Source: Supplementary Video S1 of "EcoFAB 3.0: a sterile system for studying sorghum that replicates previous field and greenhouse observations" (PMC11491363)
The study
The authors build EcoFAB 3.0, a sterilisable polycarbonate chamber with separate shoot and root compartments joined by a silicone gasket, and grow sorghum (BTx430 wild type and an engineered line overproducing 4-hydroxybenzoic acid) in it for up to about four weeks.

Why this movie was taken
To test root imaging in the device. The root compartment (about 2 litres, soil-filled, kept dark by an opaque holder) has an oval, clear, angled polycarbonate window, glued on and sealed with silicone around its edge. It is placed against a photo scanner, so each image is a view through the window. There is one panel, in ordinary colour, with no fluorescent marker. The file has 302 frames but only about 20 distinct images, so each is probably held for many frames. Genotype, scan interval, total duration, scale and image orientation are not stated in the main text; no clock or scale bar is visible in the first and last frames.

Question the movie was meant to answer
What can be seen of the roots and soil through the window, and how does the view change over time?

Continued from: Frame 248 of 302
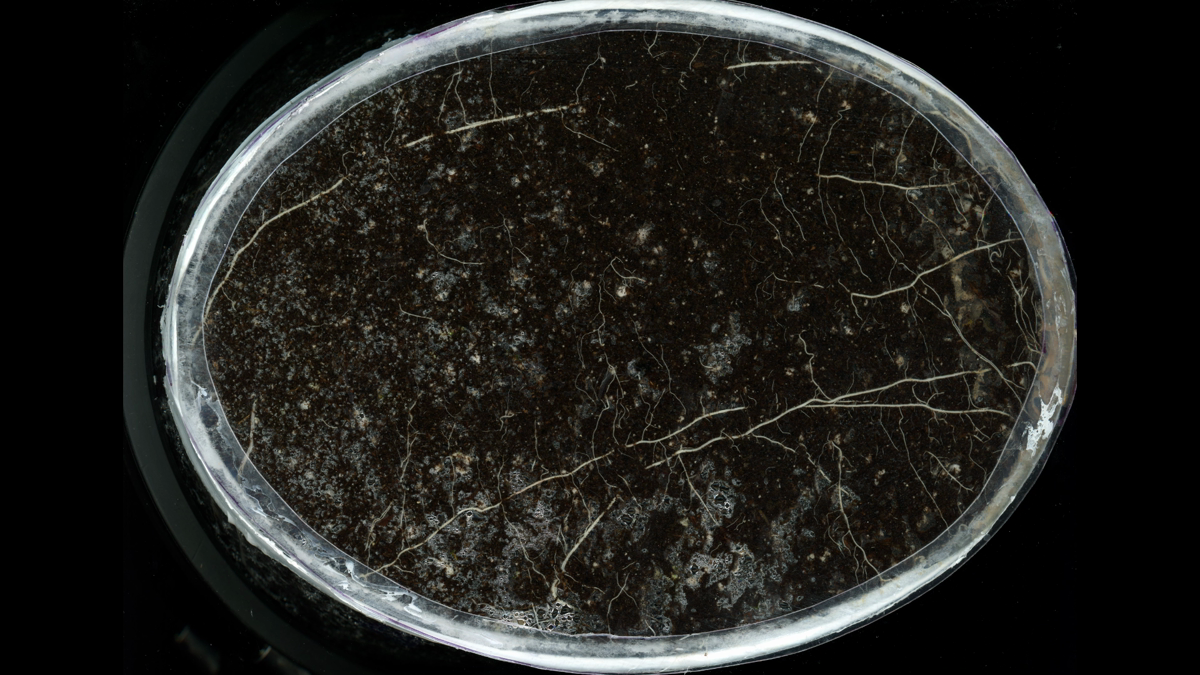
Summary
The sorghum root system colonises soil in two ways: major axes reach new ground, then laterals, each with its own meristem, multiply absorbing surface along them. Only roots touching the window are visible. The movie holds just five distinct scans (first shown at frames 1, 62, 122, 182 and 242), and their intervals are unknown.

At frame 1, one bare root had entered. By frame 62 it carried about a dozen short laterals. By frame 122 most of those followed were two to six times longer, though one had not lengthened; a second branched axis had entered, and a long, largely bare axis crossed the lower soil. By frame 182 more thick roots, probably crown roots, had appeared, fine roots lined the long axis, and a root at the far margin was visible farther inward, in line with another thick segment. By frame 244 another thick root met an existing axis and fine roots had multiplied, while the first axis's laterals were unchanged.

Air gaps and water films shifted between scans. Pauses such as frames 159–160 are held scans. No root visibly browned or decayed.

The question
The movie answers clearly what the window reveals, but only partly how the roots grow. It resolves thick axes, fine laterals, soil texture, air gaps and probable condensation. The view changes from one root (frame 1), through branching (frame 62) and several separate axes (frames 122–160), to a widespread but uneven network (frames 182–248). Individual roots can be followed between scans against soil particles, and relative lengthening can be measured.

Growth rates cannot be calculated without scan times and scale. Root hairs are not resolved, many parent connections are hidden, and a fixed visible end may be an arrested tip or a root leaving the window. A newly visible thick root may have grown in or simply come against the window. Visible length therefore underestimates the whole system. Nothing here addresses genotype.

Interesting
1. Eight laterals followed on the first axis lengthened 1.0- to 5.9-fold between frames 62 and 122, then stayed within about 6% between successive scans to frame 244 while new roots appeared elsewhere. In maize, slower lateral types stop within about 3–6 days (PMC5662930), so determinate growth is one explanation; a shift of resources to younger axes is another. Confidence is high for the halt at the window, low for the cause. Timed scans with X-ray tomography would separate arrest from growth out of view.

2. The thick root first seen at frame 242 meets an older axis exactly where that axis had dipped into the soil, at about the same width. It may be a hidden stretch of that axis, or a separate root in the same channel. Confidence in the alignment is high, in either explanation low. Excavation and sectioning would establish continuity.

3. Gaps changed from plain patches (frame 1) to ringed, bubble-like outlines (frame 62), before roots visibly reached them. Watering, temperature or evaporation could move this water; root uptake might contribute later. Confidence is moderate for redistribution, low for the cause. Moisture sensors and plant-free chambers would test it.

